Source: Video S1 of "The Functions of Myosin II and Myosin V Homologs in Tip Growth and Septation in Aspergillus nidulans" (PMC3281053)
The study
The authors delete two previously unstudied myosin heavy chain genes of the filamentous fungus Aspergillus nidulans, myoB (a myosin II) and myoE (a myosin V), and tag their products with fluorescent proteins, to learn what each does in living hyphae, in particular in tip growth and in septation (formation of cross-walls).

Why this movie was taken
It is part of the basic description of where MyoB is in living hyphae. Green is MyoB-GFP, expressed from its own promoter as the only copy of the gene; the tagged strain grows normally. Red is histone H1-mCherry, which marks nuclei. No drug or deletion is mentioned; the strain appears to be LO2390, used for the matching figure. Single panel showing several hyphae. Z-series stacks were collected every 30 s over 40 min (81 frames); each frame is probably a projection of one stack. Playback is 30 times real time. No clock or scale bar is visible in the two frames checked, and no scale is given.

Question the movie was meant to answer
Where is MyoB in the hyphae relative to the nuclei, and does its distribution change over time, and if so how?

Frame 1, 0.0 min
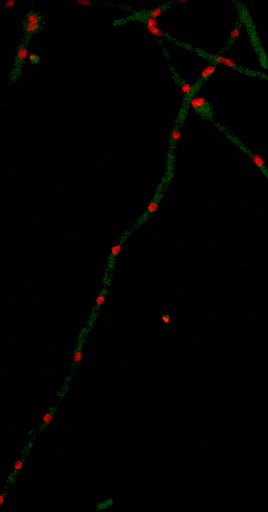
These hyphae are tubular, multinucleate cells that grow at their tips, and cross-walls (septa) later divide them into compartments. Histone H1-mCherry shows the nuclei spaced along the long hypha with no visible partition between them, sharing one stretch of cytoplasm. The rounded, swollen cell nearby, apparently continuous with a thinner hypha, is probably a germinated conidium.

MyoB is a myosin II, a motor that in other fungi and in animal cells assembles into bipolar filaments and pulls on actin. In fungal septation, a cortical actomyosin ring forms and tightens while new wall is laid down behind it. In A. nidulans, septation is coordinated with mitosis, so the nuclei serve as a cell-cycle reference. The movie asks whether MyoB stays dispersed or gathers at particular places and times, and how those relate to the nuclei.

At the start, MyoB-GFP is weak and spread through the cytoplasm, with no clear cross-band or cap at a visible tip, so most of it is probably a soluble or finely dispersed pool. Most nuclei are compact, separate and rounded or oval, consistent with interphase, though H1 at this resolution cannot exclude early mitosis. The elongated signal where hyphae cross could be one stretched nucleus or two overlapping ones. No septum is evidently being built, although small or faint assemblies could be missed.

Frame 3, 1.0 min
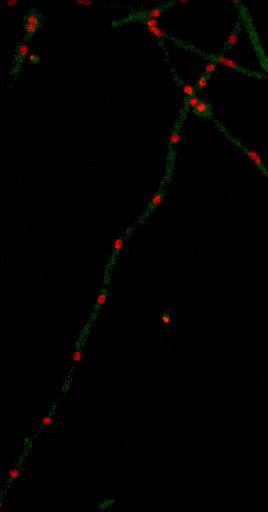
The nuclei are moving through the shared cytoplasm, while MyoB remains dispersed. In the upper part of the long hypha, a two-lobed histone signal opens within a minute into two separate nuclei along the hyphal axis. A similar close pair at the swollen cell also becomes easier to resolve as two bodies.

These pairs could be recent mitotic daughters moving apart, or interphase nuclei that were touching and then slid past each other. Because they were already lobed at the start and no chromosome condensation was seen, I can't tell which. Elsewhere nuclei drift independently: one reverses direction between time points, neighbours move opposite ways, and the lowest ones shift farther down the hypha. In A. nidulans, such movement depends largely on microtubules and dynein.

MyoB-GFP shows no persistent band or spot, either between the separating nuclei or elsewhere. Separation therefore proceeds here without visible local MyoB assembly; if these are new daughters, any septation response has yet to appear.

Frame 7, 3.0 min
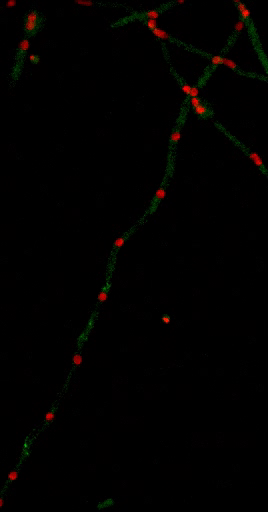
MyoB is starting to leave its dispersed pool and assemble at discrete sites in the lower long hypha, probably the first step toward septation. Small MyoB spots and short, irregular strands appear by 1.5 min in two stretches between neighbouring nuclei. They persist but change shape from one time point to the next. By 3.0 min a third, weaker cluster lies just above another nucleus. Faint signal at the lowest site at 1.0 min may have been an early sign.

The clusters spread along the hypha and partly along its edges, with no compact cross-band yet. They are probably cortical myosin filaments or nodes engaging actin cables; in other fungi, such scattered precursors are gathered into a contractile ring. Nearby nuclei remain rounded and separate, so assembly begins without visible mitosis there, though an earlier division could have triggered it.

The upper nuclear pair keeps separating in opposite directions, still without MyoB accumulating between them.

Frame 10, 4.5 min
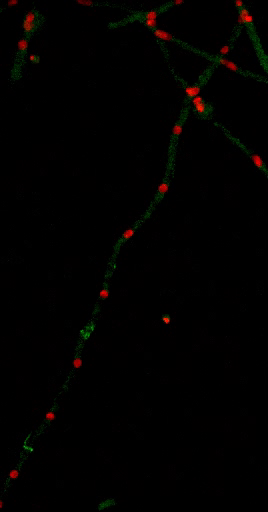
MyoB at the lowest site is being gathered from a loose cluster into a septal ring precursor. By 3.5 min part of it forms a short bar across the hypha, and at 4.5 min that bar is sharper but still joined to a strand running up one edge. The strand is probably a cortical actomyosin cable being drawn into the bar, as described in other fungi, where myosin II pulls scattered filaments together. A bar seen side-on would fit a ring around the cortex, but no narrowing is visible yet.

The next site up lags behind: its MyoB brightens and shortens along the hypha into a knotted mesh, with no cross-bar. The sites therefore mature at different rates, even within one hypha. The third cluster noted at 3.0 min has not held its place; only a faint spot farther up remains, so it may have been transient.

Nuclei flanking the two stronger sites stay compact and separate, leaving each site clear, while nuclei higher up drift together toward the swollen cell.

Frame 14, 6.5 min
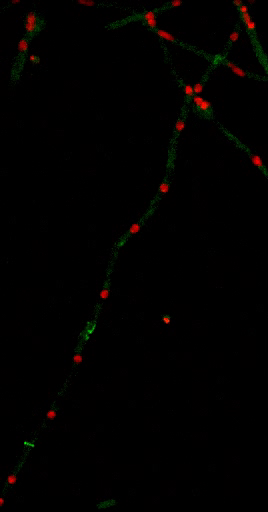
MyoB at the lowest site has finished condensing into a compact septal ring precursor. The strand along the cortex shrinks to short remnants on either side of the bar by 6.0 min, and by 6.5 min only a bright, straight bar spans the hypha. The cable was probably reeled into the ring, although some of it could have disassembled while MyoB joined from the cytoplasm. The bar has not visibly shortened, so this looks like compaction before constriction.

The next site remains a knot of strands that keeps rearranging, so its filaments are still not aligned. In the gap above it, the faint spot seen at 4.5 min grows into short strands that shift steadily up the hypha until they lie just below the next nucleus. It may be a new assembly rather than the third cluster, which had been moving the other way and was lost from view at the lower nucleus. The upper nucleus moves up as well, so strands and nucleus may share the same transport or flow.

A fourth MyoB mesh appears by 6.0 min where two hyphae cross, as nearby nuclei move away. Overlap makes its hypha uncertain, but it is brighter than the crossing was before.

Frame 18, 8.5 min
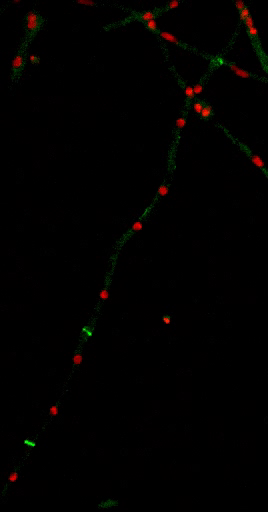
The second site has now reached the step the lowest one took about four minutes earlier: its MyoB mesh draws together, and by 8.0 min a bar crosses the hypha, with loose remnants still beside it at 8.5 min. The same order at two sites supports gathering of cortical filaments into a ring. The lowest ring becomes brighter and thicker without clearly shortening, so it is probably still recruiting myosin before constriction.

The third assembly is now mainly on the far side of its nucleus, first as a spot, then as short strands. It either slipped past along the cortex or dissolved and re-formed there; faint spots left below the nucleus at 7.0-7.5 min mean that not all of it crossed. Faint MyoB strands also flicker in the gap closest to the swollen cell, without gathering. Two nuclei now separate each consecutive pair of the lowest, second and third sites, perhaps reflecting spacing cues linked to nuclei.

At the crossing, MyoB strands lengthen along the hypha rising from beside the swollen cell, making it the likely owner, then bunch into a bright knot by 8.5 min. A nucleus in that hypha moves away. Nuclei beside the forming rings stay rounded, with no visible division.

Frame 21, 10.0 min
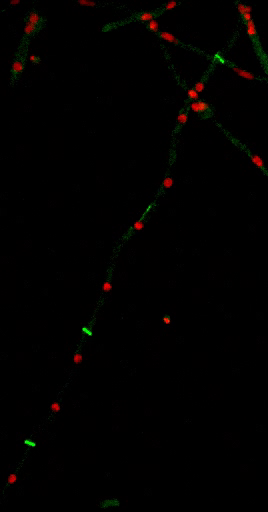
MyoB has now compacted into rings at two more sites, while the third site along the long hypha lags. The second ring loses its last loose remnants by about 9.5 min, leaving a clean bar across the hypha. At the crossing, the knot opens into a loop at 9.0 min, folds into a hook, then flattens into a bar with a short tail by 10.0 min. That bar lies roughly across the hypha rising from beside the swollen cell, strengthening its assignment there. The loop was probably cortical filaments being pulled into line.

This site took about four minutes from first mesh to bar, against roughly seven at the second. The third assembly remains a strand along the hypha, lengthening and brightening just above its nucleus, so myosin recruitment can precede alignment across the hypha.

The lowest ring keeps its width, so constriction is still not evident. The two nuclei at the swollen cell come back together, showing that a close pair need not be newly divided daughters.

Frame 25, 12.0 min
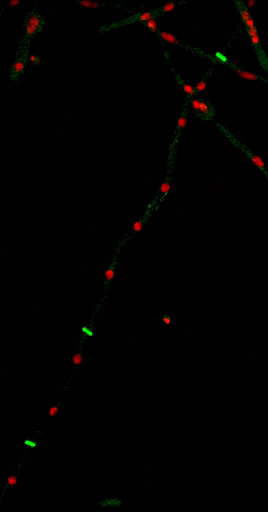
The ring at the crossing finishes compacting, while the third assembly on the long hypha gathers and then loosens again. At the crossing, MyoB loses its last tail by about 11.0 min and becomes a thick, bright bar, probably by drawing in the remaining filaments and recruiting more myosin.

At the third site, the strand shrinks to a short clump at 10.5 min, opens into an irregular piece partly across the hypha by 11.0–11.5 min, then disperses as spots and short strands along both edges between two nuclei at 12.0 min. Edge placement fits a cortical network. Gathering is evidently reversible before a ring locks in, perhaps because the filaments are not yet stably cross-linked or anchored.

Near the swollen cell, a faint MyoB spot appears above a nucleus at 10.5 min, at its edge at 11.0 and below it at 11.5. If it is one assembly, this supports small clusters slipping past nuclei along the cortex.

The two lower rings hold position and width, with no constriction yet.

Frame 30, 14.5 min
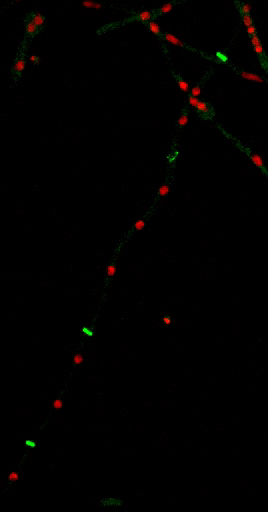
The third septation site has been abandoned between its two nuclei, and MyoB is now assembling in the next gap up the long hypha, closer to the swollen cell. The scattered strands below the nucleus fade by 12.5 min as a faint patch appears above it. The patch could be the third cluster after slipping past the nucleus, but the small spot that came down past the upper nucleus is at least as likely a source, and fresh assembly from the cytoplasm is possible. In Neurospora, remains of an aborted septal tangle migrate to a new site and form a ring there (PMC4011870).

The new assembly is also unstable: it draws into a small clump at 13.0 min, loosens at 13.5, then regathers and brightens into an irregular hook partly across the hypha by 14.5. Three nuclei now lie between it and the second ring, so the two-nucleus spacing I noted at 8.5 min was not a fixed rule.

The finished rings stay put, suggesting firm anchoring, but the lowest is now about a tenth shorter than at 12.0 min, probably the first sign of narrowing. Cytoplasmic MyoB along this hypha has dropped to roughly a third or less of its starting level, while hyphae without rings keep more than half, so ring building probably draws down a limited pool.

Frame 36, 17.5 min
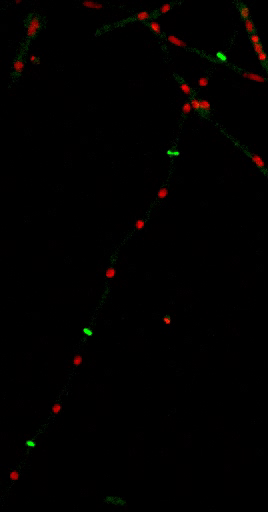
The unstable assembly nearest the swollen cell has now committed to becoming a septal ring. Its MyoB hook loosens into spots at 15.0 min, gathers across the hypha by 15.5, and forms a narrow bar by 16.0–16.5 that stays put and brightens through 17.5. Filaments that had repeatedly gathered and dispersed are therefore now aligned, and probably cross-linked and anchored to the cortex. The bar's brighter ends fit a ring seen edge-on, where the two sides overlap most signal. Three nuclei still lie between this ring and the second, while the nucleus above moves away toward the swollen cell, with no division visible.

The lowest ring, the first to form, is constricting: by 17.5 min it is about a quarter shorter than at its widest, after a full-width stage of about six minutes. The second and crossing rings follow, each having shortened by roughly a fifth since about 15 min. All three started narrowing some five to six minutes after becoming clean bars. Such a pause could allow myosin to finish accumulating and wall-building machinery to arrive; the machinery is not labelled here.

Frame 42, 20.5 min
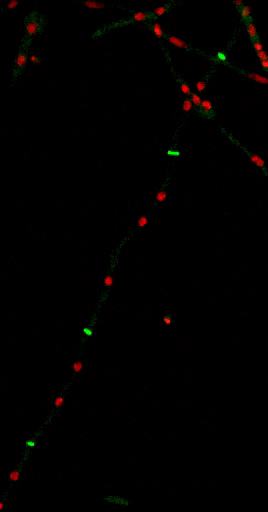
The newest septal ring, nearest the swollen cell, is consolidating while the three older rings slowly constrict. At the new site, MyoB fills in the dimmer middle of its bar, making it straight and evenly bright by about 19.0 min with almost no change in width. Seen end-on in the same study's Video S2, a MyoB ring keeps its diameter while its centre fills to form a disk, which then contracts. The filling middle here is therefore probably the side view of that step, although the near-saturated signal cannot prove it.

The lowest, second and crossing rings are now all roughly a quarter to a third shorter than at their widest. They have taken five to seven minutes to lose that much, so constriction begins slowly, as expected if closure is paced by inward wall growth, which is not labelled here.

Nuclei keep shuttling within their stretches: the one above the new ring joins the cluster at the swollen cell, then separates again, and the two between the lower rings draw closer. None crosses a ring or visibly divides, though that alone does not show that the rings block passage.

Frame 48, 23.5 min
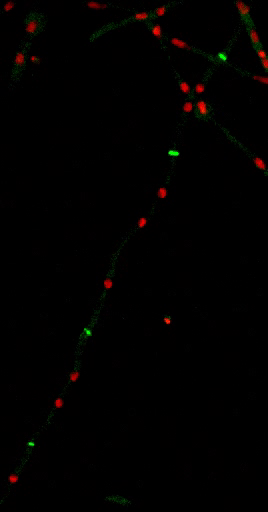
Three septal rings are now closing, and they lose MyoB as they close. At the lowest site, the bar is down to about half its full width and a bit over a third of its peak signal by 23.5 min, a drop suggesting that myosin leaves the ring rather than simply becoming concentrated. The second ring loses signal from about 22.5 min, and faint MyoB spots appear beside it by 23.0–23.5 as the cytoplasm around it looks slightly brighter. The crossing ring sends out a short strand along its hypha at 21.5 min, with a spot beside it at 22.0, while its bar continues to dim slowly. The spots and strand are probably material shed from the rings, though filaments newly recruited from the cytoplasm could look the same.

The newest ring, near the swollen cell, becomes slightly shorter and thicker, perhaps the start of its own constriction. The rings are therefore still staggered, following one another roughly in the order they formed.

The nucleus below the second ring moves away toward its neighbour, and two nuclei at the swollen cell slide together until they overlap, without visible division.

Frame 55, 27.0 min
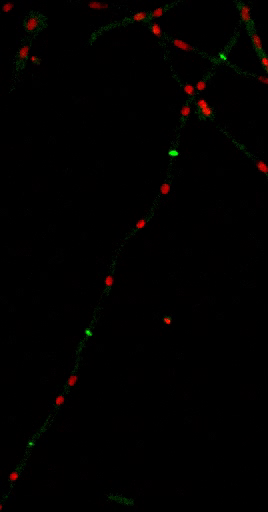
MyoB is now leaving three of the four septal rings as they close. The lowest ring has dwindled to a compact dot by 27.0 min, about fourteen minutes after it first shortened, so its constriction is probably nearly complete. The dot may mark a small central opening, since A. nidulans septa usually keep a pore, but wall and pore are unlabelled here.

The crossing ring keeps shedding: at 24.5 min short MyoB strands splay from it, and by 26.5–27.0 it is a much smaller bar with less than half its peak signal. The second ring is also below half its peak, with a strand beside it at 26.0–26.5. Because both rings lose signal overall, shedding now seems likelier than fresh recruitment at these sites. Fission yeast rings likewise expel actomyosin bundles as they contract (PMC5077295).

The newest ring stays bright but becomes slightly shorter, with tapered ends, which strengthens the case for early constriction. At the swollen cell, the overlapping nuclei separate into two lobes again, with no evidence of mitosis.

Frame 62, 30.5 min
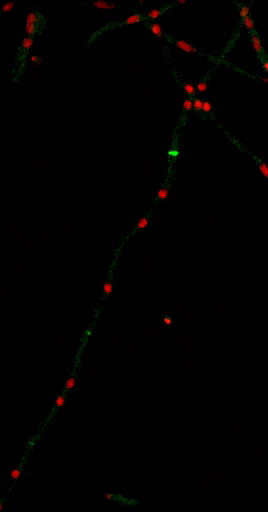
MyoB has almost completely left the three older septal sites, so the myosin ring behaves as a temporary machine that is dismantled as closure ends. The lowest dot fades to a trace, the second ring collapses to a dot by about 28.5 min and the crossing ring by 29.0, close to the order in which they formed. Last traces follow a different order: the crossing dot is lost in the cytoplasmic signal by about 30.0, while the second site still holds a faint speck. As the crossing ring vanishes, cytoplasmic MyoB rises on its upper side and just below the swollen cell. Released MyoB therefore probably returns to the dispersed pool, though some could be degraded; any finished septal wall is unlabelled.

The newest ring remains bright but about a tenth to a fifth narrower than at its widest. It widens slightly after 27.0 min, so its early narrowing has paused or partly relaxed. A MyoB strand appears at one edge at 29.5 min, shortens to a stub by 30.0 and is gone by 30.5. The ring gains no signal as this happens, so the strand was probably shed, although a cortical filament being drawn in could look similar.

The overlapping nuclei at the swollen cell separate again, without visible mitosis.

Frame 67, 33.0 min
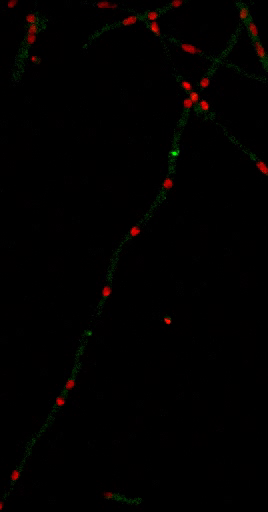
The newest septal ring, nearest the swollen cell, is now clearly constricting and losing MyoB, about 17 minutes after it became a bar. The bar shortens from about 31.0 min. A MyoB strand rises along one edge at 31.5 and splays toward the swollen cell at 32.0, then shrinks to a speck. By 33.0 only a short, dimmer clump remains, with faint signal beside it and little more than half the ring's peak signal. Because strands appear as the ring shrinks and dims, myosin filaments are probably peeling off, as at the crossing ring.

The trace at the lowest site fades into the cytoplasmic signal by about 32 min, while the second site keeps a faint speck, so the last MyoB lingers for different times.

The nucleus below the newest ring moves toward it as its neighbour moves away, with no visible division, so ring closure proceeds while nuclei keep shuttling.

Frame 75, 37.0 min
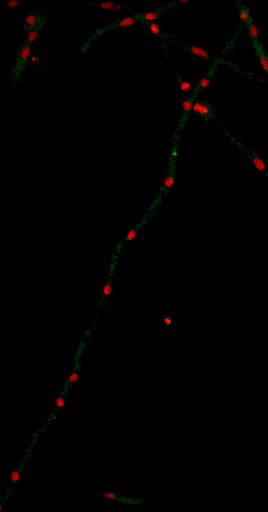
The last septal ring, nearest the swollen cell, is finishing closure, and MyoB is returning to its dispersed state along the hyphae. The short bar shrinks to a dot by 35.0 min, with only a brief speck beside it at 33.5, and then dims in place through 37.0. Cytoplasmic MyoB in the long hypha below it is higher than before this ring began to shed. The residual dot probably marks myosin at the small central opening, as suggested for the lowest site. The trace at the second site fades into the cytoplasmic signal by about 36.5 min.

All four rings followed a similar schedule: some five to six minutes at full width, then about 12–14 minutes from first shortening to a dot. Narrowing began slowly and ended with a faster collapse over the last three to six minutes; the newest ring paused in between. No new MyoB assembly replaces the old ones.

The nucleus below the newest ring approaches it until 34.5 min, then backs away. Another nucleus moves into the swollen cell and overlaps its neighbour, with no visible division, so nuclear movement continues as septation ends.

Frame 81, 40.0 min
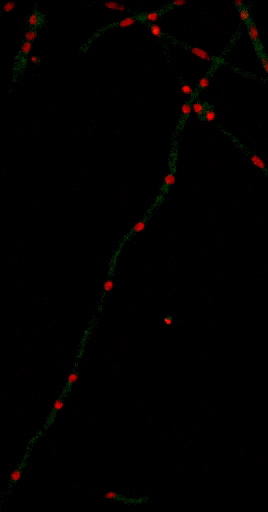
MyoB has now left the last septal site, and the hyphae are back to a dispersed pool like the one at the start. The dot at the newest site drops sharply by 37.5 min, lingers as a faint speck until about 39.0 and can no longer be told from the cytoplasmic signal by 39.5. The last myosin at the presumed central opening has probably disassembled into subunits that diffuse away. Bleaching may add to the dimming, but the surrounding cytoplasm stays visible while the dot disappears.

From first cluster to last trace, each of the four sites held MyoB for roughly 24–35 minutes, so it marks septum construction rather than the finished cross-wall. No new site or lasting tip cap forms.

The overlapping nuclei in the swollen cell part again into two rounded bodies, while the two below the newest site drift toward it. No division is visible near the four sites during the movie, so any mitotic trigger probably preceded it.

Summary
MyoB behaved as a temporary septation motor. It was recruited from the cytoplasm, assembled into cortical rings and released as they closed. It began dispersed, with nuclei sharing the cytoplasm. Spots and strands appeared at two sites by 1.5 min, and meshes condensed into bars across the hypha, the lowest compact by 6.5 min and the second clean by 9.5. A third ring formed at the crossing by 10.0 min, probably in the hypha rising from beside the swollen cell, whose cytoplasmic MyoB fell on both sides of it. A fourth, near that cell, followed repeated gathering and loosening and became a bar at about 16 min. Each ring stayed at full width for five to six minutes, then narrowed over about 12–14 minutes, slowly at first: the lowest from about 13 min, the second and crossing rings from about 15, the newest from about 23 with a pause before its collapse after 31. Rings shed MyoB strands as they closed, and the last speck disappeared by 39.5 min. Nuclei kept moving, with no division visible near the sites. Actin, wall and pores were unlabelled, so contraction against actin and septum completion are inferred.

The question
The movie answers this clearly for MyoB's distribution and partly for its relation to nuclei. MyoB is dispersed (0.0 min), gathers into strands and a bar (6.5), forms bright rings (14.5), narrows to dots (27.0–35.0) and is dispersed again (40.0). Rings form in the gaps between nuclei, not on them, and no obvious nuclear MyoB was seen. Spacing is not fixed: two nuclei separated the lower rings, three the next pair. The upper-left hypha lengthens without a lasting MyoB cap. No mitosis was recognised near the sites, so the movie cannot say when assembly follows division, and weak tip MyoB could be missed.

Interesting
1. Dispersed MyoB along the septating hypha falls to about 15–35% of its starting level by 14 min, while hyphae without rings keep about 55–85%. It then recovers to about 50–65% as rings shed, although several other hyphae keep dimming. Rings therefore probably draw on, and refill, a limited local pool. I am fairly sure of the direction; bleaching, focus and a dark display cutoff make the amounts uncertain. Quantify raw total and cytoplasmic signal, and photoconvert MyoB in a ring to follow its release.

2. The third assembly gathered and dispersed before the newest ring formed in another gap, which also received a small MyoB spot from the swollen-cell side. Neurospora shows a similar aborted tangle whose remains migrate to a new site (PMC4011870). The instability is clear, but which cluster seeded the ring is uncertain. Use faster imaging with actin and a septation-site marker such as a formin or septin, and perturb actin cables.

3. The four rings ran on similar schedules and collapsed to dots in nearly the order they formed, though the crossing ring lost its last trace first. In end-on views (Video S2) a ring fills to a disk at constant diameter before contracting, so the full-width stage may be disk filling, and each ring may start its own timer. The schedule is fairly sure; the cause is a guess. Image MyoB with chitin synthase and a wall dye, and test whether inhibiting wall synthesis prolongs the full-width stage.

